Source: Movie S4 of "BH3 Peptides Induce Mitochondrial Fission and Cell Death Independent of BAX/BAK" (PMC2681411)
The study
The authors treat cultured mouse embryonic fibroblasts (MEFs), with or without the pro-apoptotic proteins BAX and BAK, with short peptides copied from the BH3 domain of BH3-only proteins. They test what these peptides do to cell survival and to mitochondria. The peptides carry eight D-arginines so that cells take them up.

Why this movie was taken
It is the control-peptide movie, for comparison with a movie of cells given unmutated BID BH3 peptide. The cells are Bax-/-/Bak-/- MEFs given a mutant BH3 peptide (in the paper, mutant BID BH3 has two conserved residues changed to alanine, which disrupts binding to pro-survival BCL-2 proteins). Mitochondria are stained with Mitotracker Red CMXRos (red). Single panel; live spinning-disc confocal imaging, 100x objective, 37C. The related figure used 50 nM dye, 100 µM peptide and 1 min intervals; whether these apply to this movie, and when peptide was added relative to the first frame, is not stated. 11 frames; no clock or scale bar is visible in the frames supplied.

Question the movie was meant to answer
What do the shape and movement of mitochondria look like over time in BAX/BAK-deficient cells given the mutant peptide?

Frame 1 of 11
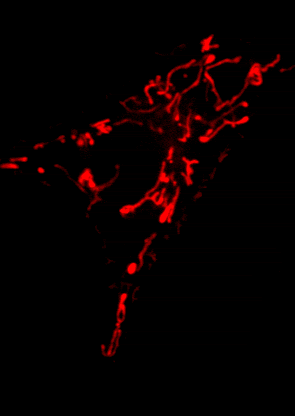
This fibroblast's mitochondria form a dynamic population, continually reshaped by fusion (mitofusins and OPA1) and DRP1-driven fission, and carried by motors, mainly along microtubules. Mitotracker CMXRos enters them in proportion to their membrane potential, so the strong, confined staining shows that many were polarised when they loaded. Because the dye also binds thiols, its later retention would not prove that potential persists.

Without BAX and BAK, these cells lack the usual effectors that permeabilise the outer membrane, so the experiment asks whether a BH3 peptide can alter mitochondria by another route. The mutant peptide's disrupted binding to pro-survival BCL-2 proteins makes it a control for the arginine tag and for imaging stress.

Here the network is mostly tubular: long, sometimes branched mitochondria run through the cell body and line up along its narrow extensions, as expected of microtubule-guided organelles. They skirt a dark area that is probably the nucleus. The population is not uniform, with short rods and dots in one extension, and thick clumps, bulbous ends and small loops elsewhere. Some of this may be baseline, since BAX/BAK loss has been reported to reduce fusion in other work. Dim tubules may simply lie outside the focal plane. Peptide exposure time is unknown, so this may not be an untreated state.

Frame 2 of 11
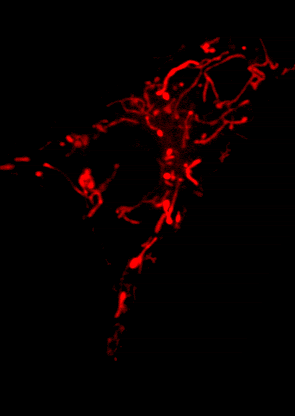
The mitochondria are being remodelled locally while the network keeps its overall layout. Tubules still skirt the presumed nucleus and line the extensions, and many remain long, so there is no cell-wide fragmentation. Near the cell's broad end, a compact coil has loosened into a thinner, folded tubule and a neighbouring arc now looks thicker and more continuous. Motors pulling on tubules could produce both changes, and fusion may contribute to the second.

Beside the nucleus, part of a long tubule has given way to short rods and round bodies, while its swollen far end has opened into a thinner, curved branch. DRP1-driven fission could explain the break, but so could the linking segment leaving the focal plane; the loop near the tip of the lower extension has also dimmed. The rods in the side extension barely move, so mobility differs between regions. Mixed, local changes like these fit ordinary mitochondrial dynamics and give no clear sign of a peptide effect.

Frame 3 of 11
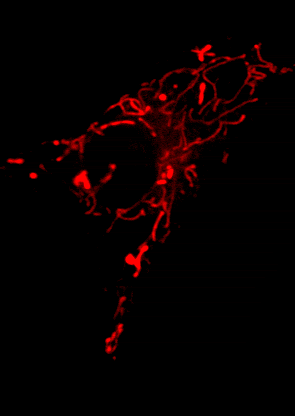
The mitochondria are still changing shape locally while most stay tubular. Long, thin tubules now run through the broad end, and one reaches in toward the nuclear margin. Bright round bodies and short rods persist beside the nucleus, so the scattered fragments are not spreading through the network.

The thick arc that I suggested might involve fusion is now a thin, dimmer loop, so a focal shift or briefly overlapping tubules is a better explanation. The loop near the lower extension's tip has brightened again, so its earlier fading was probably also focal and not lasting depolarisation. On the nucleus's other side, the tubule leading toward the side extension has become faint, separate pieces, where fission or loss of focus could each apply.

In the side extension, the rod and neighbouring round mitochondrion shift outward together. The mitochondria flanking the nucleus move the same way almost as far, and those in the broad end about half as far. Most of this shift therefore belongs to the cell as a whole, through cell movement or stage drift, and needs no transport of its own. A swollen body in the lower extension now has clear branches, so swelling and tubule shape remain changeable without cell-wide fragmentation.

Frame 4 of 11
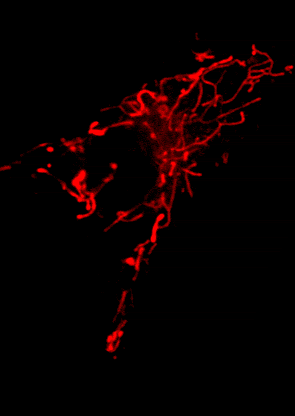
Most mitochondria stay tubular and the network keeps its layout, while individual members shift between compact and extended shapes in both directions. In the broad end, a stout rod is gone and a longer, thinner tubule runs near its place, which could be stretching along a microtubule, fusion with a neighbour, or a different mitochondrion coming into focus. Along the nuclear margin, a thick tubule has thinned while its outer end is now a stout fold, as if membrane and matrix had gathered there. The round bodies across the nucleus are now short rods, and the hairpin beside them has opened into a branched form, so rounding there is not progressive.

The tubule leading toward the side extension, faint and broken before, is bright and continuous again; focal loss explains this more simply than fission followed by refusion. It ends in a bright, elongated tip, much as it did two frames earlier. The separate round mitochondrion that lay near that tip can no longer be identified, so it may have joined the tubule, overlapped it or left focus. The outer rod appears to continue outward while the mitochondria around the nucleus hold nearly still, so any further travel there would be its own.

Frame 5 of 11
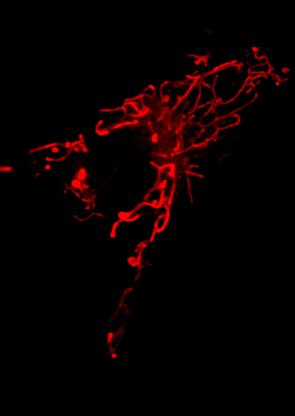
The mitochondria beside the nucleus now form a more connected network. Along the margin leading to the lower extension, the separate short rods of the last frame have become long, branched tubules, and the club-ended tubule below them is now a closed loop. Fusion could join the rods and seal the loop. However, faint links were already visible between some of them, so much of this may be hidden segments coming into focus.

Across the nucleus, the branched group dims and its thick clump becomes two rounded bodies on thin tubules. The tubule running from there toward the side extension is faint again, supporting focal shift over repeated fission and refusion. Opposite brightness changes on the two sides also argue against cell-wide depolarisation.

In the lower extension, the swollen body now appears as a ring. Stress can produce ring-shaped mitochondria in other cells, but one curled tubule or a hollow-looking section is weak evidence for that, and most of the network remains tubular.

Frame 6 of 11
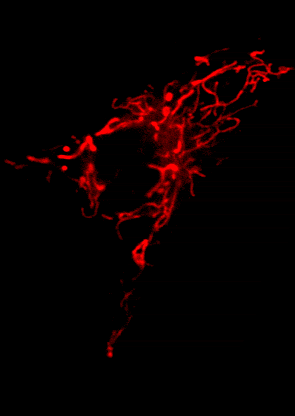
The mitochondria at the base of the side extension have shifted together toward the nucleus. Two round bodies, the stout tubule between them and the group at the nuclear edge all move the same way, by different amounts. A shared displacement suggests cytoplasmic flow or partial retraction of the extension more than independent motor runs, although the cell edge is unlabelled. The rod farther out is replaced by faint pieces and a shorter rod, whose identities are uncertain.

In the lower extension, the ring has lengthened into an open loop with a tapered end, favouring a curled or looped tubule over a stress-induced spheroid. The hooked tubule above the nucleus likewise now forms a narrow loop, by folding, overlap or fusion.

The connected network I described beside the nucleus is now dimmer and partly beaded, so that gain in connection was probably largely focal. Long tubules persist in the broad end, still without cell-wide fragmentation.

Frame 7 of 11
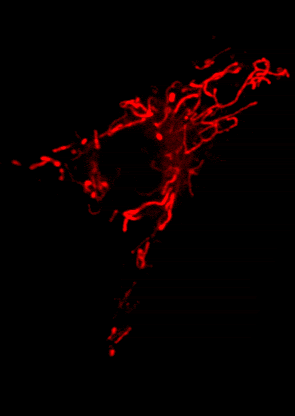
The mitochondria of the side extension and the nuclear flank beside it keep shifting toward the nucleus. The extension's base moves more than twice as far as the opposite nuclear margin, and the broad end hardly moves, which fits flow or partial retraction of this side of the cell.

At that base lie a slanted rod, an oval body and an upright rod, while the stout forked tubule is no longer bright. Fission of that tubule could give such pieces. However, a faint tubule and a small separate body already lay where the slanted rod and oval body would have started, given the shared shift, and a dim streak remains along the stout tubule's course. Brightening of existing mitochondria while the tubule leaves focus is therefore the simpler reading.

The rest of the cell shows no breakup. Near the lower extension, the beaded network is again made of smooth, continuous tubules, so its beading was not lasting fragmentation. The thick branched clump just above has almost vanished, more likely through focal shift than local depolarisation.

In the broad end, the tubules stay long and branched, and a hooked tip now forms a ring, by curling, overlap or fusion. This mixture remains local remodelling without a cell-wide collapse.

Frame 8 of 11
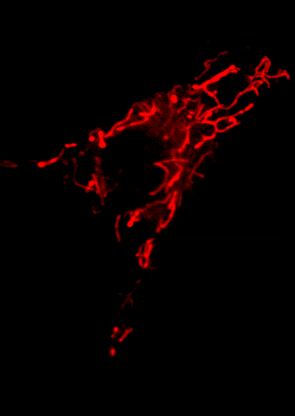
The mitochondria continue local remodelling, with the clearest candidate for fission so far. Between the nucleus and the broad end, two tubule arms that met at a sharp bend now end apart, both bright near the gap. DRP1 could have cut them there, though two touching tubules sliding apart would look similar.

At the base of the side extension, the pieces move toward the nucleus again by unequal amounts, supporting continued flow or partial retraction. A thin arc now runs between the oval body and the upright rod, so these two may be parts of one curved mitochondrion, or simply touch.

Along the nuclear margin, an angular, branched tubule stands out where faint curves already lay, more likely a rise into focus than new growth. The cluster of round bodies across the nucleus now shows one round body among thin tubules, so rounding there is still not progressive, and most of the network remains tubular.

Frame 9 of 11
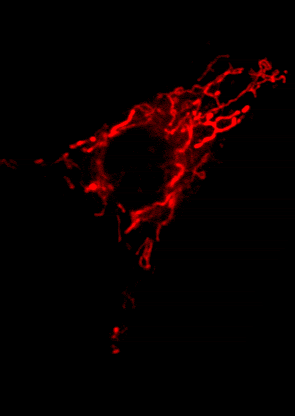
The mitochondrial network keeps its tubular layout, and the break I flagged last time persists. Between the nucleus and the broad end, the two arms still end apart and in focus, which favours a real separation over focal loss, though tubules sliding apart remains possible. A second candidate for fission appears farther into the broad end, where a short rod now sits just beyond the tip of a tubule that was continuous and beaded there. DRP1 often cuts at such narrowings, but the cut itself is not resolved.

The angular tubule along the nuclear margin has disappeared while the rod beside it remains, supporting my view that it had only risen into focus. Nearby, a short side branch now forms a small ring, probably by curling.

At the base of the side extension, the oval body is still present, now round and at the inner end of an outward-pointing rod, so these two may have met or overlapped. The upright rod is no longer distinct. Mitochondria there and along the near side of the nucleus still edge inward, but less than half as far as in the previous step, so the flow or retraction is slowing. These changes remain local, without cell-wide fragmentation.

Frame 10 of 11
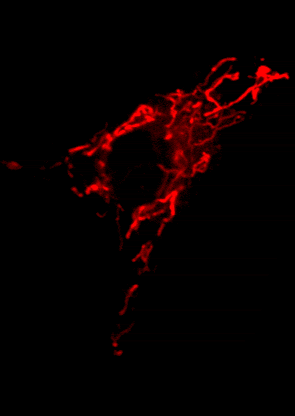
The mitochondria in the broad end keep their branching plan while their apparent thickness changes sharply. The stout forked tubules along one side are now thin and dim but hold nearly the same course, while tubules just beside them become bright and smooth. Such opposite changes in neighbours favour a shift in depth or cell tilt over real thinning or depolarisation.

This weakens my second fission candidate: the separate rod is gone, and a faint, continuous tubule now reaches near its place. At the first break, the dim arms now nearly meet, with faint signal between their ends, so that separation is in doubt too.

At the far tip, the open coil has become a compact, bright clump, probably by folding or overlap. The small ring near the nucleus now belongs to a larger folded loop. In the lower extension, a long rod lies where faint pieces were, through transport or refocusing. Despite small beads at the side extension's base, the network shows no cell-wide fragmentation.

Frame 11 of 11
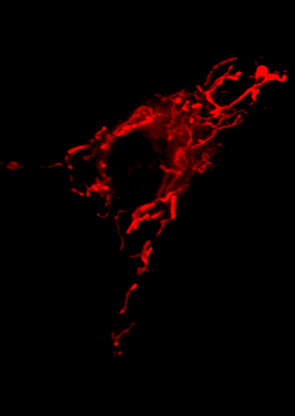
The two arms of the first fission candidate, between the nucleus and the broad end, now join again as one bent tubule. They may have refused, or touching tubules may have slid apart and back; either way, that break did not last.

Above the lower extension, two arms that appeared joined at a sharp bend now end apart by a very narrow gap. DRP1-driven fission is possible but weakly supported. The same neighbourhood showed two separate upper ends a few frames ago, so these may be two touching tubules. The outer arm is also not a free rod, since its lower end now connects to the tubule leading toward the extension, and no later frame can test the gap.

Elsewhere the mitochondria hardly move since the last frame, through a quieter moment or a shorter interval. At the far tip, the clump has rounded into a smooth body still joined to a tubule, through local swelling or tighter folding.

By the end, long branched tubules coexist with rods and round bodies much as at the start. The sequence shows continual local remodelling, with no cell-wide fragmentation or clear peptide effect. Without a known pre-peptide state, it cannot exclude a subtle effect, and retained dye does not prove that membrane potential persists.

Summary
Fibroblast mitochondria are continually reshaped by fusion, DRP1-driven fission and motor transport along microtubules. Without BAX and BAK, the cell lacks the usual effectors of outer-membrane permeabilisation. With no clock, I give times as frames; the 11 frames span about 10 minutes only if the 1 min interval applies.

In frame 1, long tubules already coexist with rods, round bodies and coils. Through frames 2–5, compact mitochondria open into tubules and others fold, while apparent breaks and links often reverse, largely through focal shifts. Over frames 6–8, mitochondria at the side extension's base move toward the nucleus, about three times as far as those on the opposite nuclear margin, while the broad end shows no such inward shift; flow or partial retraction fits, and it slows from frame 9. The short pieces at that base in frame 7 were largely present before, so they need not reflect fission. The clearest break, in frames 8–9, has rejoined by frame 11, and the candidate in frame 11 is weak. Little moves between frames 10 and 11. The network was remodelled locally without collapsing.

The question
The movie answers the question partly. In this one cell, mitochondria stay mixed but mostly tubular, and remain mobile until the nearly still last pair of frames. The number of separate mitochondrial pieces does not rise (42 in frame 1, 36 in frame 11), and small rounded pieces stay near 4–5% of the mitochondrial area. In the companion Movie S3, a BAX/BAK-deficient cell given BID BH3 peptide, the same measures go from 51 to 104 pieces and from about 6% to 34%, as tubules become round bodies and movement fades. An untreated BAX/BAK-deficient cell (Movie S1) stays tubular (31 to 46 pieces, 1% to 5%). The mutant-peptide cell therefore resembles the untreated cell. This supports an effect that needs the intact BH3 sequence more than the arginine tag or imaging, but each condition is one cell in one focal plane, and the time of peptide addition is unknown. A subtle effect is not excluded. Movement here is local and uneven, mainly bending, folding and short displacements. Retained dye does not establish membrane potential.

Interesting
1. Diffuse signal rises beside the nucleus, mostly by frames 4–6 on the broad-end side and from frame 6 on the side-extension side, while the area occupied by mitochondria shrinks by about 17%. The cell may be thickening as it partly retracts, so the haze could be out-of-focus mitochondria, or dye may be leaving them. The untreated cell of Movie S1 shrinks by a similar 16%, so retraction is probably not due to the peptide. I am fairly sure of the haze, but not its cause. Z-stacks with a membrane marker, matrix-targeted fluorescent protein and TMRM would separate these.

2. The far-tip mitochondria alternate between coil, extended network and compact body (frames 1, 4, 9, 11). This could be reversible folding or local swelling; I am moderately sure of the shape cycle, less of identity. Photoactivated matrix protein and fast 3D imaging could distinguish them, with light-dose controls.

3. Forked tubules in the broad end keep a similar branching plan from frames 4 to 11, although individual branches change. Microtubules or ER contacts may hold the junctions. I am moderately confident in the pattern, but anchoring is a guess. Imaging both structures, then applying low-dose nocodazole, would test it.

